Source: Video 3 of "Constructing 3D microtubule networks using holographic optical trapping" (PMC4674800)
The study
The authors use holographic optical traps to hold and move beads attached to single microtubules, so that filaments can be arranged in three dimensions in a flow chamber. There are no cells: the parts are taxol-stabilised pig-brain-type (porcine) tubulin filaments, silica beads and purified human kinesin-1 (KIF5A).

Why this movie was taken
It is a model transport experiment on a pre-built crossing of two suspended microtubules, one above the other (about 500 nm apart in height). Large 2 µm beads, the handles, carry a non-motile kinesin mutant (E237A) and hold the filaments; smaller 1 µm beads, the model cargos, carry wild-type kinesin-1. A cargo can be brought to a filament with its own trap. Imaging is label-free, apparently brightfield, in a single panel; there are no fluorescent markers. Filaments may be hard to see, and a bead's rings change with its height relative to focus. No clock or scale bar is visible in the two frames checked; frame interval and playback speed are not stated.

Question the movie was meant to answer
How does a kinesin-carrying bead behave on a microtubule that crosses another one, and do the handle beads move meanwhile?

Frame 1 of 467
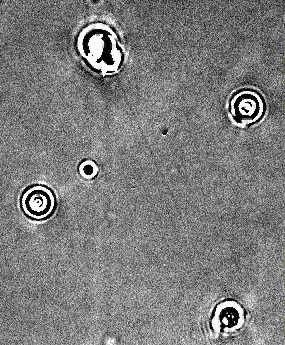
The system is a minimal transport network built from purified parts: two taxol-stabilised microtubules, each suspended between trapped handle beads, crossing with about 500 nm between them in height. The handles carry the E237A kinesin mutant, which grips tubulin without walking, so they act as anchors. The cargo carries wild-type kinesin-1, known from other work to take 8 nm steps toward the microtubule plus end, one ATP per step, at up to roughly 0.8 µm/s. At the crossing, a 1 µm cargo is wider than the gap, so its motors could reach both filaments: it might pass, pause, switch or become tethered. Because the handles are held elastically, any displacement of them would report force transmitted through the filaments.

At the start, four large handles lie at the corners of a skewed cross. The filaments themselves are not visible, but joining opposite handles puts the crossing near the middle of the field. One cargo-sized bead sits near the left handle, close to but slightly off the inferred left-right filament, so it may be bound or still trap-held. The upper handle overlaps a smaller body on its side toward the crossing, probably a second cargo. A single frame cannot show whether either is walking, nor filament polarity.

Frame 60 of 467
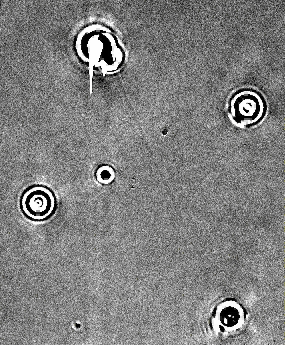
The cargo is pressed onto the left-right microtubule and then let go, and the handles record the force. Between about frames 5 and 16 the cargo sweeps across the filament line to the far side, its rings changing with height. Over the same frames the left and right handles shift together toward the left, by about a twentieth of the cargo's apparent diameter, and slightly toward the lower-handle side. The upper and lower handles move much less. A motor on one track could not make that sideways sweep, so the optical trap was probably moving the kinesin-coated bead and dragging the filament with it once they touched. Around frames 16–18 both handles spring back together and the cargo's core changes, as expected if the trap lets go or the contact slips. The cargo returns to the filament line by about frame 31.

From there it creeps along the filament toward the crossing, by about 0.4 of its diameter by frame 60, without pulling the handles noticeably. This fits wild-type kinesin beginning to step, though a weak remaining trap could also explain so short a move.

The upper handle and its attached body change pattern; the streak there looks like detector saturation, not a microtubule.

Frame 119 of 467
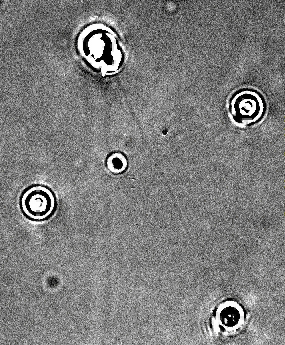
The cargo keeps advancing toward the crossing, which strengthens the case that its wild-type kinesin-1 has engaged the left-right microtubule. It gains most of a bead diameter along the inferred filament, yet still lies about two diameters short of the crossing, so its motors should not yet reach the second filament.

The path is not straight. Until about frame 89 the cargo moves mainly toward the right handle, sitting slightly on the lower-handle side of the inferred line. It then shifts about half a diameter sideways, ending on the upper-handle side. A 1 µm bead linked by motors at its surface can pivot around a suspended filament while the motors step, which probably explains this shift. Trap steering or filament bending could also do so, and the trap's state is not visible.

The handles show no sustained displacement, so any motor force transmitted to them is too small to see here. Filament polarity remains unproven, but if kinesin is driving this motion, the plus end lies toward the right handle.

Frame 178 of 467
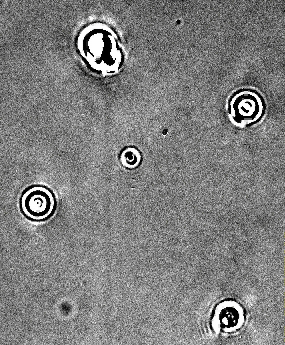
The wild-type kinesin-1 on the cargo is probably still pulling it along the left-right microtubule. Its advance toward the right handle is nearly even throughout, totalling about two-thirds of a bead diameter. Many successive motor steps would look this smooth at this scale, though a steadily moved trap could too.

Meanwhile the cargo wanders across its track: it slips back to the lower-handle side by about frame 139, then returns to the upper-handle side, and its core pattern flickers as its height changes. Forward progress with reversible sideways motion fits a bead swinging on a flexible motor tether, so the sideways shift noted earlier now looks more like loose swinging than a lasting turn around the filament.

The cargo's centre is now about one diameter from the inferred crossing, so its leading surface probably still falls short of the second microtubule. No slowing or capture is evident yet, and the handles stay in place, giving no sign that the filaments transmit a large pull.

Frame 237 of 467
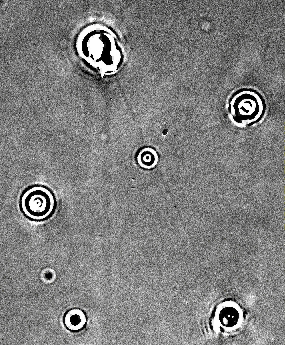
The cargo has reached the crossing, where its kinesin-1 motors probably can now touch both microtubules. It advances along the left-right filament by about three-quarters of a bead diameter, leaving its centre only about a quarter diameter short of the inferred junction. Any slowing in the last 20 frames is within the tracking jitter, so neither a pause nor a capture is established.

After about frame 207 the cargo moves from the upper-handle side of its track to the lower-handle side, and by frame 237 its core pattern changes, indicating a height change. Contact with the second filament could tilt the bead this way, but it swung similarly on its tether before the junction, so this may be more of the same.

A free cargo-sized bead and a smaller particle drift mainly toward the upper-handle end of the chamber, unlike the cargo's track-directed advance. That argues against flow carrying the cargo, though not against trap steering. The handles stay put.

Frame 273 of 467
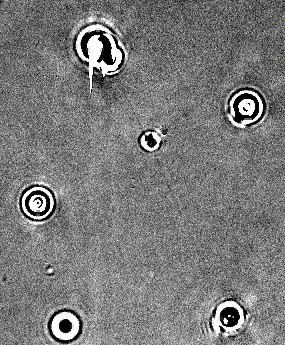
The cargo's kinesin-1 has probably engaged the second microtubule at the junction while still walking on the first. It moves almost a bead diameter, sideways toward the upper handle as well as forward. The forward part, about half a diameter toward the right handle, keeps the earlier pace, so the junction does not halt it. Its centre ends slightly past the original crossing point.

The sideways part builds steadily after about frame 250 and leaves the cargo half a diameter off the left-right line. From about frame 255–260 the faint line of the second microtubule begins to bow toward the right handle near the crossing, which it had not done before. The cargo therefore seems to be carrying this filament along rather than passing it freely. The path lies between the two filaments' directions, as expected for a bead loaded by both. Contact without binding, with the second filament only a barrier, or trap steering could also deflect it.

The core is mostly dark after frame 243, suggesting a different height from frame 237. The right handle begins to shift toward the left near the end, by an amount only just above its jitter. Free particles wander in different directions, so the earlier drift was probably diffusion rather than flow.

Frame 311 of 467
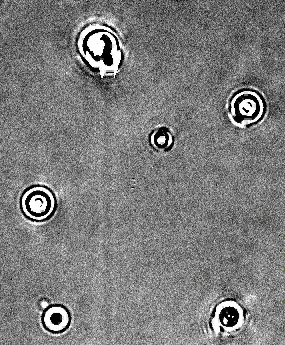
The cargo is caught between the two microtubules, strains both, and then breaks free of the second one. Until frame 295 it moves mainly toward the upper handle, ending about a bead diameter off the left-right line. The second microtubule bows toward the right handle by about a third of that diameter. All four handles probably feel the load: the left and right handles are drawn inward and toward the upper handle, the upper handle moves toward the crossing, and the lower handle is pushed away from it. The shifts are about a twentieth of the cargo's apparent diameter or less, and least certain for the noisy upper handle.

The second filament thus shifts lengthwise opposite to the cargo's motion. Kinesin pulling the cargo toward the upper handle would produce that recoil, whereas a trap dragging the bead should carry both filaments with it. A tug-of-war between motors on the two tracks is therefore the likeliest cause.

At frame 296 the strain starts to release. The handles and the second filament return to about rest within a few frames, and the cargo swings back in two quick steps by frame 301, roughly ten times faster than its forward motion. That fits motors detaching from the second filament under load. The core pattern changes too, so the bead shifts height.

The cargo ends slightly toward the upper-handle side, nearly a diameter beyond the crossing, with forward pace unchanged overall.

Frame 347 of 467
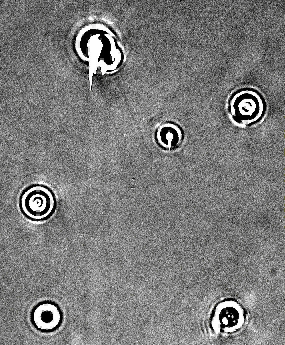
The cargo has probably come free of the second microtubule, and its wild-type kinesin-1 appears to be carrying it on along the left-right filament. It gains about half a bead diameter toward the right handle, almost parallel to the line between the left and right handles, at close to its pre-crossing pace. Its centre is now about one and a half diameters beyond the inferred crossing, so its trailing surface should be out of reach of the other filament, and no new backward jump suggests a remaining tether. The apparent stop after frame 341 is too brief to call a pause.

The cargo keeps a small offset toward the upper handle. Its rings widen by frame 341 and stay wide, so the bead has probably shifted in height, perhaps by pivoting around its track; trap steering is still possible.

A free bead meanwhile wanders in the opposite direction, which argues against flow carrying the cargo. The upper handle's changes are intermittent, and the other handles hold, so no sustained pull is evident.

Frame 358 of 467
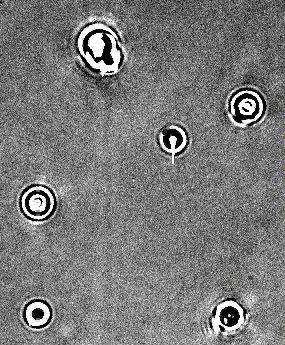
The cargo swings back onto the left-right microtubule rather than making clear progress along it. For the first few frames it barely moves, still on the upper-handle side. Between frames 353 and 354 it drops about a fifth of its diameter toward the lower-handle side and stays there, its centre now close to the inferred filament line. A turn this abrupt fits a flexible motor tether swinging or a contact slipping better than kinesin stepping, though a trap adjustment could do the same. The swing uncovers a dark speck that lies still in the field, so the speck says nothing about rolling.

Net forward gain is less than a tenth of a diameter, below the earlier pace, but the swing and short interval prevent calling this a stall.

The upper handle's outline also shifts slightly at frame 354, but it has changed intermittently before. The second microtubule lies straight and no handle is measurably displaced, so nothing shows that the cargo is still linked to that filament.

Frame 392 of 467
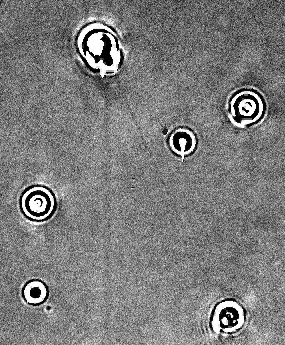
The cargo has resumed its advance along the left-right microtubule, so the brief lull in the previous interval was probably not a lasting stall of its kinesin-1. It gains about a third of a bead diameter toward the right handle, somewhat slower than its usual pace. Swinging blurs that comparison. Until about frame 375 the cargo leans slightly toward the upper handle; by frame 381 it has dropped across the filament line and ends on the lower-handle side. Pivoting on a flexible motor tether while stepping would produce this, though filament bending or trap steering remains possible.

The cargo leaves the stationary speck behind, with a clear gap between them by frame 392.

A free bead drifts toward the left handle while a small particle near it wanders, as expected from diffusion. The handles hold position apart from small pattern changes, so no sustained pull is evident.

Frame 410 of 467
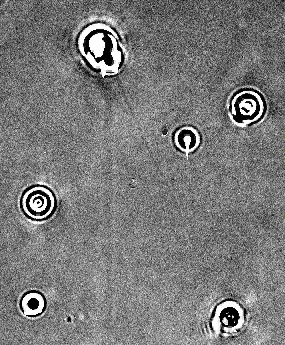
The cargo keeps moving along the left-right microtubule, probably still carried by its wild-type kinesin-1. It gains about a quarter of its apparent diameter toward the right handle, back near its usual pace, which further weakens the idea of a lasting stall. Around frame 401 it swings onto the filament line and its rings widen, so its height probably changes; it then slips back to the lower-handle side while still advancing. Loose motor attachment or filament bending could allow this, though trap steering remains possible.

A free bead of similar size meanwhile moves farther, away from the left handle and with varying height, as expected from diffusion. The cargo's smaller, track-directed gain contrasts with that.

The handles hold, giving no sign of a large pull.

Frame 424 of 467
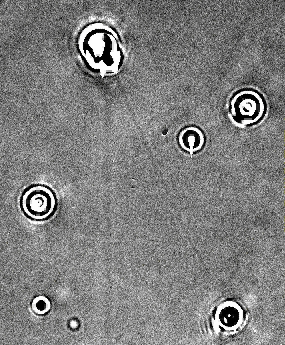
The cargo keeps moving toward the right handle, probably still driven by its wild-type kinesin-1 stepping on the left-right microtubule. It gains about a sixth of its apparent diameter along the filament, near its usual pace and shared fairly evenly between the two halves of the interval. The lateral motion does not last: the bead rises onto the filament line by about frame 417, then falls back to the lower-handle side by frame 424. Its rings widen near frame 419 and narrow again, so it also shifts in height and returns. Steady advance with a reversible swing fits motors holding the bead through a flexible link, though trap steering remains possible.

The free bead also drifts toward the right while its rings shrink steadily, so its direction no longer argues against flow. Its earlier reversals and a nearby particle's back-and-forth wandering still favour diffusion. The handles hold position, and the left handle's core only flickers, so no load is evident even as the cargo nears the right anchor.

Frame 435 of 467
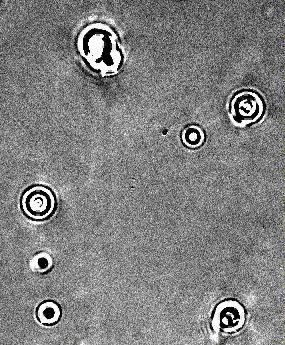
The cargo swings back toward the left-right microtubule and keeps edging along it, probably still carried by its wild-type kinesin-1. Most of the sideways return happens by frame 426, leaving the bead closer to the filament line but still slightly on its lower-handle side. Its rings tighten at the same time, so its height probably changes too. Net gain toward the right handle is only about an eighth of its apparent diameter, close to the recent pace. A quick swing with slow advance still suggests a loosely tethered, stepping bead, though trap steering cannot be excluded.

A second cargo-sized bead enters beside the left handle around frame 429 and travels roughly two diameters inward in six frames, its pattern changing with height. The nearby free bead mostly wanders, which argues against uniform flow. The newcomer's speed and direction could reflect trap pulling, local flow or diffusion; nothing shows filament binding.

The handles keep their positions despite changing core patterns, so no load on them is evident.

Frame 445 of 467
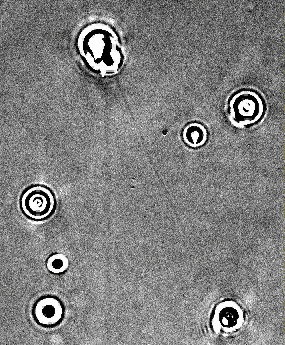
The wild-type kinesin-1 on the cargo is probably still stepping along the left-right microtubule. The bead gains about a tenth of its apparent diameter toward the right handle, close to the recent pace, and keeps a small offset toward the lower handle. Its core pattern flickers without settling, as expected for a loosely held bead jiggling in height, so no new swing is established. A little over one apparent diameter still separates its edge from the right handle, leaving track to walk.

The newcomer near the left handle behaves differently: it jumps about a diameter inward by frame 437, slips back, then wanders. These reversals now favour diffusion over the steady trap pull or flow I considered earlier. The neighbouring free bead barely moves sideways while its rings widen, so it is mainly changing height.

A faint straight line between the crossing and the lower handle may be the second microtubule; if so, the cargo is not dragging it along. The handles hold position.

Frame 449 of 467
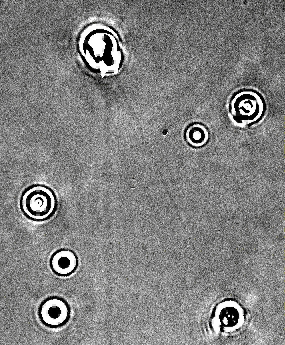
The cargo probably remains linked to the left-right microtubule by its wild-type kinesin-1, but four frames are too few to show stepping clearly. It gains less than a tenth of its apparent diameter toward the right handle, and the handles' own jitter in the same direction accounts for part of that. The cargo stays on the lower-handle side. Its lopsided core becomes round only in the last frame, so a small height change is possible but not yet established.

The two free beads near the left handle both shift about a quarter diameter inward, toward the lower handle's side, which weakens my earlier preference for pure diffusion. Weak local flow or hydrodynamic coupling could move them together. Their up-and-down wandering differs, though, and only the newcomer's rings widen clearly, so random motion still contributes.

The handles show no sustained pull. The faint line of the second microtubule is near the noise in any one frame, so its dropping from view here does not mean that the filament has moved or broken.

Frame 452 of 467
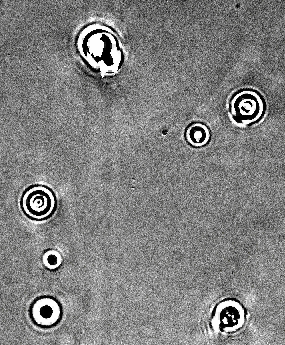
The cargo stays close to its track, probably still held to the left-right microtubule by its wild-type kinesin-1, but this interval is too short to resolve stepping. Its gain toward the right handle is only about a twentieth of its apparent diameter, barely above the handles' jitter. The round core seen at frame 449 turns lopsided again in the next frame, so it was passing flicker rather than a lasting height change.

The two free beads reverse their recent inward shift and move back outward, by roughly a third to a half of a diameter. The one nearer the left handle makes most of its move in the first two frames while its rings shrink abruptly, meaning it changes height; the other moves mainly in the last two. This reversal and mismatched timing weaken the shared flow or coupling I suggested, and favour diffusion. The cargo does not follow their larger excursions, as expected for a tethered or trapped bead. The handles hold, showing no load.

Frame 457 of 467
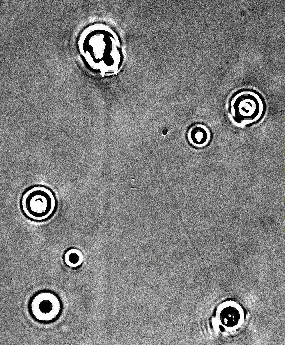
The cargo stays close to the left-right microtubule, probably still held there by its wild-type kinesin-1, with about one apparent bead diameter of track left before the right handle. It gains only about a twentieth of its diameter toward that handle. That matches its recent pace but is near the tracking jitter, and its slight sag toward the lower handle is largely shared by the left and right handles, so neither stepping nor a new swing is resolved.

The small free bead near the left handle jumps about a diameter inward, mostly between frames 453 and 454. Its pattern is briefly disrupted and then restored, so it changes height during the move, and it barely shifts afterward. Its larger neighbour creeps toward the left handle instead, which argues against shared flow. Diffusion remains possible, but a one-frame jump followed by quiet would also fit a trap catching or moving the bead, so my preference for diffusion is less secure. Nothing shows filament binding. The handles give no sign of sustained load.

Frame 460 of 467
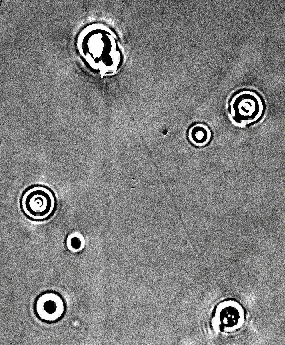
The cargo probably stays linked to the left-right microtubule by its wild-type kinesin-1. It shifts only a few hundredths of its apparent diameter toward the right handle. The direction fits the track, but so small a move could be jitter, and about one diameter of track still remains.

The small free bead near the left handle moves almost a diameter toward the filament's side, in uneven steps that are largest in the last frame. This renewed motion weakens my idea that a trap had caught it, though trap steering remains possible. It is still far from the filament, so no binding is shown. Its two-lobed outline at frame 458 probably blends two positions, so the disrupted pattern near frame 454 is weaker evidence for a height change than I stated.

Its larger neighbour reverses and drifts inward at right angles to it, its rings shrinking slightly, which fits independent diffusion better than uniform flow. The upper handle changes outline slightly, but no sustained pull is evident.

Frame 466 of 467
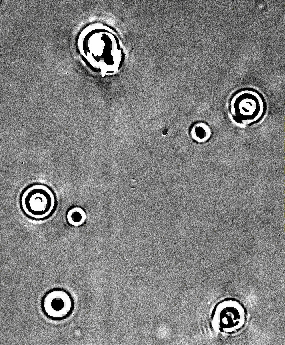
The cargo probably shifts in height while still held to the left-right microtubule by its wild-type kinesin-1. Its bright core breaks up around frames 463–464, then turns dark and stays so to frame 466. It also moves slightly toward the filament line, as expected if it swings on a flexible motor link, though trap adjustment could do the same. Forward gain, after allowing for the handles' shared jitter, is too small to show stepping, and over one diameter of track remains.

The small free bead travels nearly 1.4 diameters toward the filament in an almost straight line, slowing at the end. This continues its previous direction, so I now favour trap steering over diffusion; it may be a second cargo being brought in. It has reached neither the left handle nor the inferred filament.

Its larger neighbour moves a quarter diameter in another direction, which argues against uniform flow. The handles stay near their rest positions, so the load they carried while the cargo strained the crossing has not returned.

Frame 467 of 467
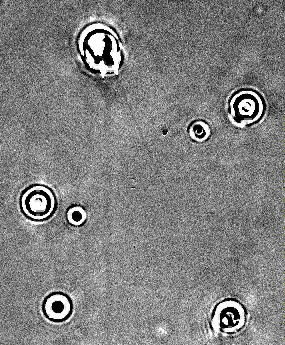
The cargo swings slightly back onto the left-right microtubule, probably on the flexible link formed by its wild-type kinesin-1. It moves less than a tenth of its apparent diameter across the track, with no resolvable forward gain. A small bright ring reappears in its core, so the dark core was a passing height fluctuation, not a settled state.

The small free bead near the left handle almost stops, still well short of the inferred filament. One quiet frame after a long straight run would fit trap steering but cannot exclude diffusion. Its larger neighbour moves a tenth of its diameter the other way, toward the lower side of the chamber.

The movie ends with the cargo past the crossing and over one diameter from the right handle, so its behaviour at the track's end remains unseen. The handles end near rest, so the displacements seen when the cargo met the first filament and when it strained the second were both temporary. Kinesin-driven passage remains the likeliest reading, with trap assistance not fully excluded.

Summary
Two taxol-stabilised microtubules, each held between two handle beads by the non-walking E237A mutant, cross with a gap of about 500 nm. The cargo, probably moved by its trap, meets the left-right filament over frames 5–16 and drags the left and right handles with it; they spring back by about frame 18. The cargo settles on the filament by about frame 31 and then advances toward the right handle, probably by wild-type kinesin-1 stepping. It reaches the crossing by frame 237. From about frame 255 to 295 it is drawn toward the upper handle, ending about a bead diameter off its line. The second microtubule bows by about a third of that diameter, and the handles shift. At frame 296 the strain releases: handles and filament return within a few frames, the cargo by about frame 301. It continues on its original track to frame 467, ending over one diameter short of the right handle. Its forward pace is similar before, during and after the detour. If kinesin drives it, that filament's plus end lies toward the right handle.

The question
Largely answered for one passage. The cargo passes the crossing and stays on the left-right microtubule, after a temporary attachment to, or obstruction by, the second one (frames 255–301). The handles do move, twice: when the cargo is brought to its filament (frames 5–16) and while it strains the crossing (about frames 271–296). Each shift is at most a few hundredths to just under a tenth of the cargo's apparent diameter, and recovers. At other times any load is within jitter. The left and right handles also fluctuate together along their shared filament, as expected for a linked pair. The trap's state, trap stiffness and time scale are not given, so force and true speed stay unknown. One passage cannot give the odds of passing, pausing or switching.

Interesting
1. The crossing produces a visible tug-of-war (frames 255–301). The second filament is pushed lengthwise toward the lower handle while the cargo moves toward the upper one, the recoil expected from motors walking on it. In the first contact, by contrast, the left and right handles were both dragged one way, as by an outside trap. Myosin Va cargoes at actin crossings are also thought to settle such contests by motor number (PMC5461480). Confidence is moderate to high that both filaments were loaded, moderate that motors on the second caused it. Repeat with calibrated handles, known polarity and different motor densities.

2. Forward pace along the first track barely changes even while the cargo is being pulled sideways, but sideways speed along the second filament is about twice that pace. Bead rotation while both filaments bend might add to stepping, but this is a guess. Confidence is moderate for the speeds, low for the cause. Track marked cargos in three dimensions to measure rotation.

3. The cargo swings across its track and changes height while advancing, for example in frames 119–178 and 375–424. Flexible motor links probably allow this and might help a bead get around obstacles. Confidence is moderate for swinging, low for its cause. Vary motor number on single filaments.

